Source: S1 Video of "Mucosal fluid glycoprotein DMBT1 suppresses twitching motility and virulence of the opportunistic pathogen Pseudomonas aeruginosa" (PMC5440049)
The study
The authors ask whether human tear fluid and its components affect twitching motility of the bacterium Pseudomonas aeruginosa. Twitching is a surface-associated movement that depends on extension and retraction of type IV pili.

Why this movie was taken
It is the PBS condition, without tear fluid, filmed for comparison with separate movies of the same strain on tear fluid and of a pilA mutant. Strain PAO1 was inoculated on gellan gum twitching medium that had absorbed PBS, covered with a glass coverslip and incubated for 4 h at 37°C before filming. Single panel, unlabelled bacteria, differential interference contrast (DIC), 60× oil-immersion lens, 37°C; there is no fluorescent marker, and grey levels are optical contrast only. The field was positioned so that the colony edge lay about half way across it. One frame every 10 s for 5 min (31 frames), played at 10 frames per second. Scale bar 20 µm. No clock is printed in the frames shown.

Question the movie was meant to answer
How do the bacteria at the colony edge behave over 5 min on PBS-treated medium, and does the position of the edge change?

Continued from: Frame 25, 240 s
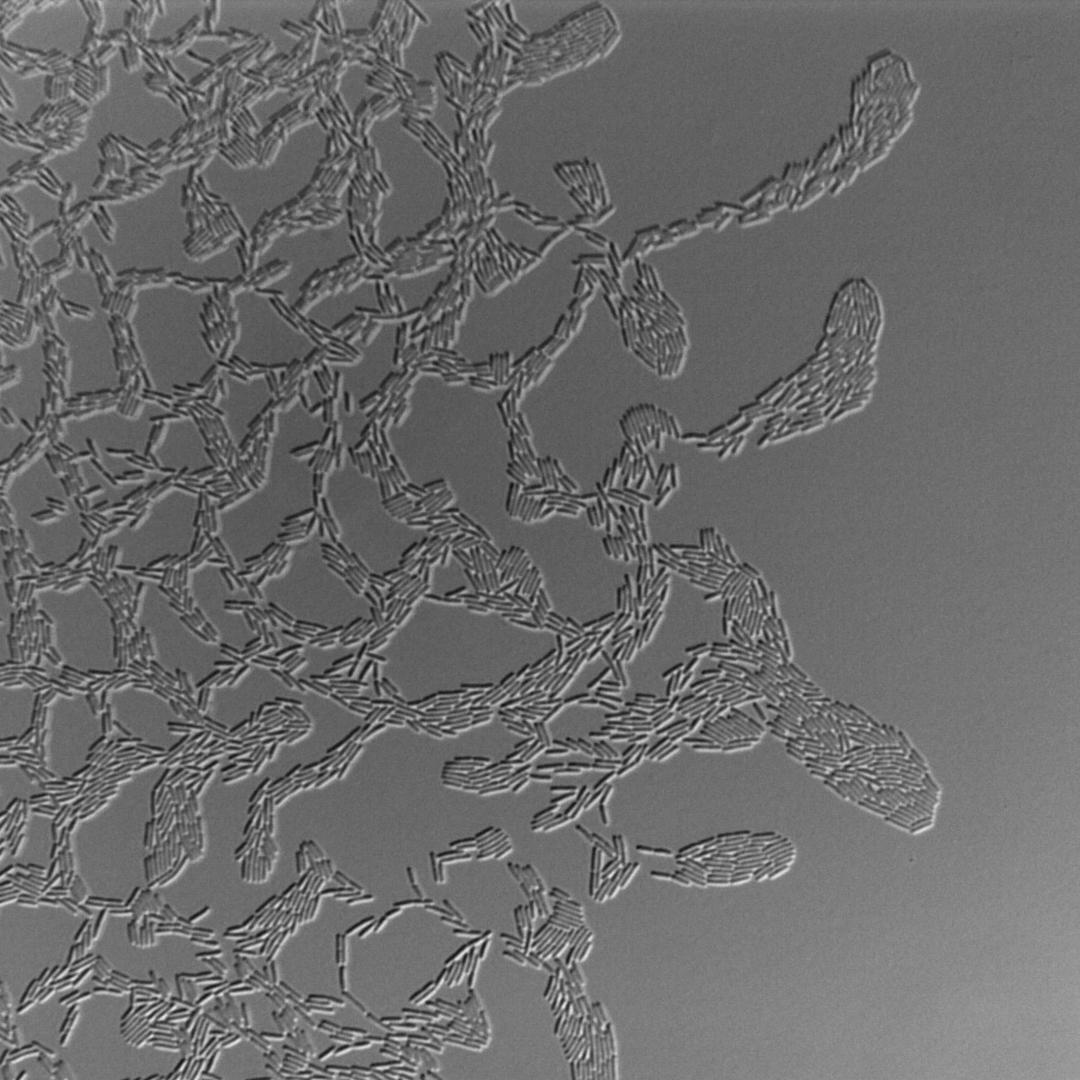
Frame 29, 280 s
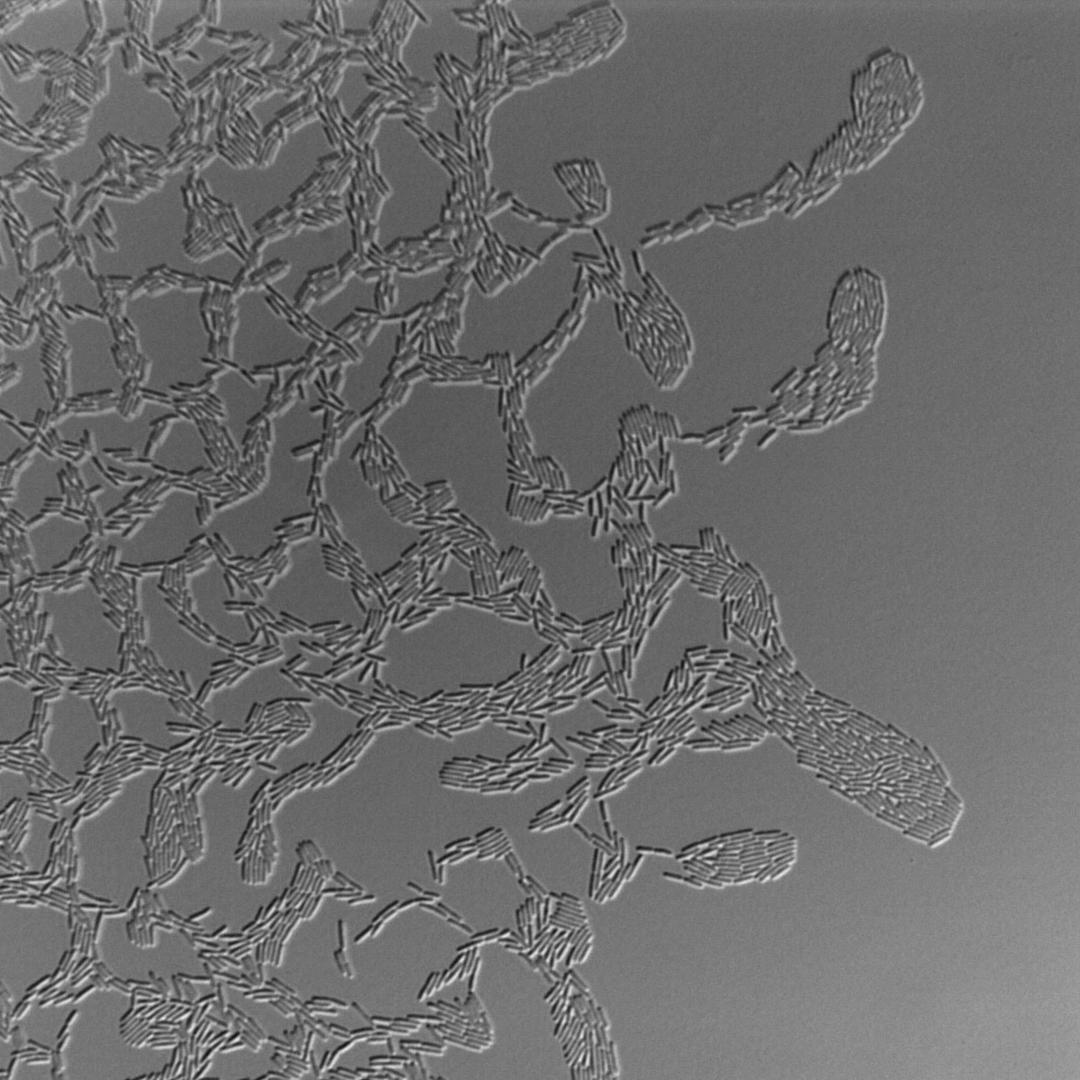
The front is still advancing, with the rafts now at clearly different speeds. The large raft gains about 3 µm, close to a full cell length and its fastest 40 s so far, while the second and the downward-pointing rafts gain roughly half. The uppermost moves only slightly. Its tail cells crawl outward faster than its tip, opening a gap from the neck by about 270 s, which fits a supply stream with brief breaks.

The smaller raft below the large one nearly stalls while it is cut off from its cluster. Only by 280 s does a cell at the cluster swing out to touch a short file at the raft's rear, so a grip from behind does not explain the stall; lost contact or balanced pulling within the raft could. The second raft draws its rear out into a strand of a few cells, again suggesting stronger pull at the front.

Links keep turning over behind the edge. By 250 s the single-file arc breaks at one end, stranding a short file, while the wedge at its other end and the small raft both rejoin the cluster. Farther back, a free-ended strand reaches the strand below by about 260 s, and another thin link parts by 280 s. The colony thus remodels its lattice while spreading.

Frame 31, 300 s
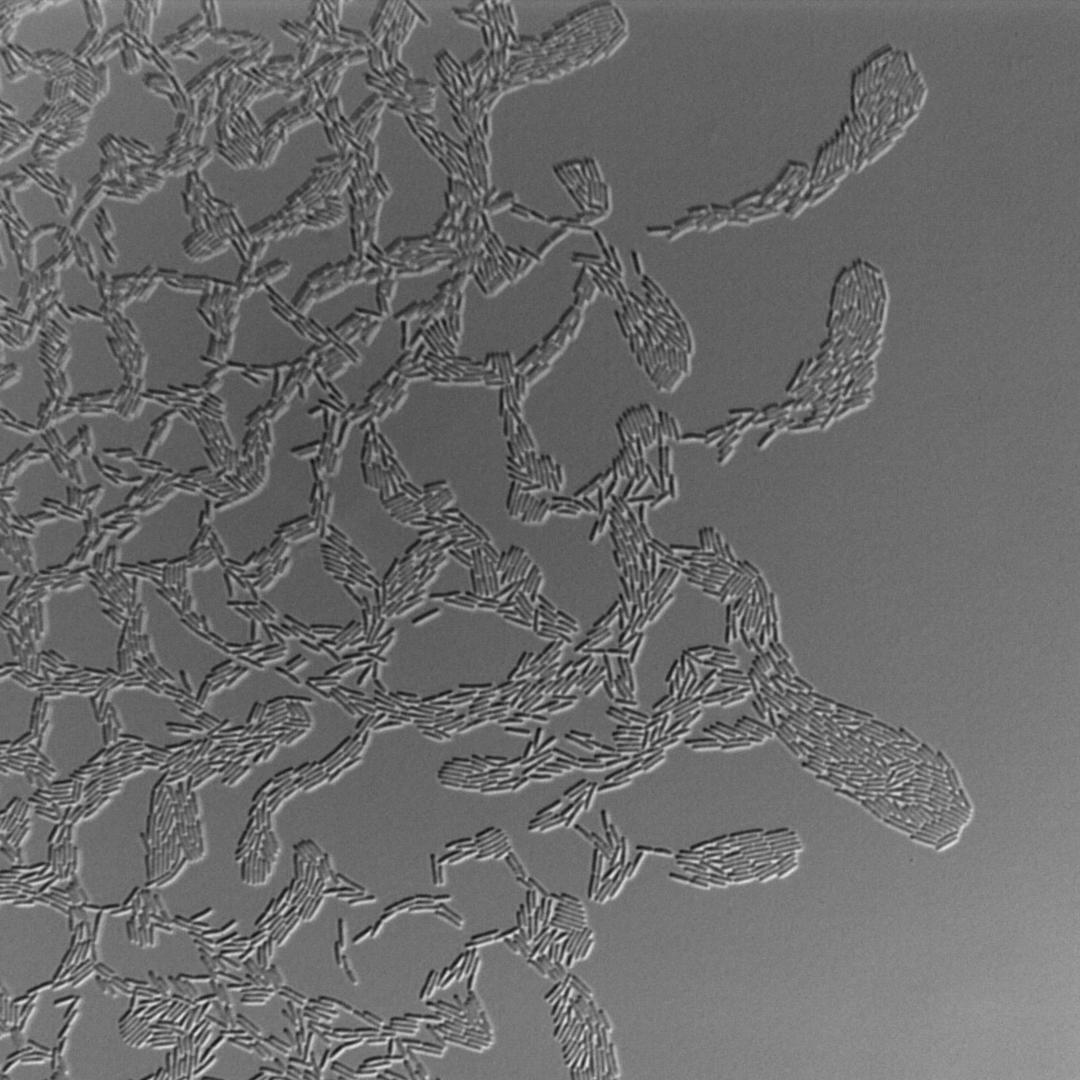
The PBS colony is still expanding as the film ends. The large raft gains about 1.2 µm in 20 s, over a third of a cell length and a little slower than its recent burst, and the second raft gains about as much. The uppermost and the smaller lower raft pick up again, each gaining about 0.7 µm, more than in the previous 40 s, while the downward-pointing one almost stops. The uppermost raft does so while its tail draws farther from the neck with no replacement cells yet, and the smaller one after its rear was bridged, so being joined to the colony does not by itself set a raft's speed.

Behind the second raft, cells close a gap in the thick strand below and join its supporting cluster, while a nearby side link thins to bare contact. Pili gripping neighbours could shift cells between branches this way. The single-file arc tightens and parts from the cluster, and one cell peels off a strand into open space.

Over 5 minutes the leading rafts have moved outward by about 7 to 19 µm, each at its own pace, while the lattice behind them was repeatedly rewired. The speed and contact-dependent movement fit twitching, but showing that pili drive it needs the pilA mutant; this film supplies the tear-free baseline.

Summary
*P. aeruginosa* spreads here as a connected cell population. Blunt rafts of aligned rods lead, and cells behind them move along a lattice of narrow trails, an architecture known from other twitching colonies under a coverslip or similar surface [PMC5253354]. In this species, retraction of type IV pili drags cells over surfaces and probably against neighbours; the pili are invisible here.

At 0 s the rafts already extend from the colony on thin necks. By 80 s their tips are moving outward, and the uppermost raft has parted from its neck. It absorbs followers, is detached at 160 s, rejoined by 240 s and detached again at 300 s, still advancing. The large raft lengthens and broadens while the cell mass behind it thins, so it probably recruits cells from there. Growth over 5 minutes would lengthen cells only modestly, so motility explains the spread better.

Several side rafts behind the edge barely move, yet thin links around them break and re-form throughout. Local pulling plus cell-cell contact explains this better than pushing from behind.

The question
The edge moves outward, and its cells advance mainly as aligned groups rather than as scattered individuals. Comparing 0 s with 300 s, the large raft's tip advances roughly 19 µm, the second raft's roughly 14 µm, the uppermost and small lower rafts about 9 to 10 µm, and the downward-pointing raft about 7 µm. The lowest raft gains about 10 µm before it reaches the border of the field at about 160 s. The frames at 80, 160 and 240 s show that the advance is sustained but uneven.

The movie answers the question clearly for this field. It cannot by itself show pilus dependence, a tear effect or variation between colonies. In the companion pilA film the edge creeps less than 2 µm in 5 minutes as a compact sheet whose cells hardly rearrange. That fits pili driving both the advance and the rewiring seen here, though it is one field with a denser colony.

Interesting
1. Raft speed does not simply follow size or supply. The large raft speeds up after the first 40 s, then keeps to about 2.3 to 3.1 µm per 40 s while it grows more than threefold in area. The uppermost raft is fast while detached early on and slowest soon after it is rejoined, whereas the small lower raft stalls while detached and resumes once bridged. Balance among the pulls inside each raft may matter more. The pattern is clear for these few rafts, the cause is not. Test: track many rafts, then cut necks with a laser.

2. The second raft turns strongly: one front corner leads by 120 s and becomes a narrower head pointing well away from the raft's first course, while the other corner slows to a crawl and is left as a flank. A few leading cells may steer the group, though uneven gel could too. The turn is clear; its cause is a guess. Test: track cells with labelled pili, and compare mutants in Pil-Chp, the system that controls twitching direction [PMC12632253], on uniform gel.

3. Several blunt side rafts behind the edge hold their tips for 5 minutes, despite resembling moving ones. Another, at the top of the field, hardly moves for 80 s, then advances to a total of nearly 5 µm, so a stall need not be permanent. Their pili may pull in balance, or matrix may anchor them. The stalling is clear, the explanation uncertain. Test: label pili and matrix, use matrix-deficient mutants, and film longer.

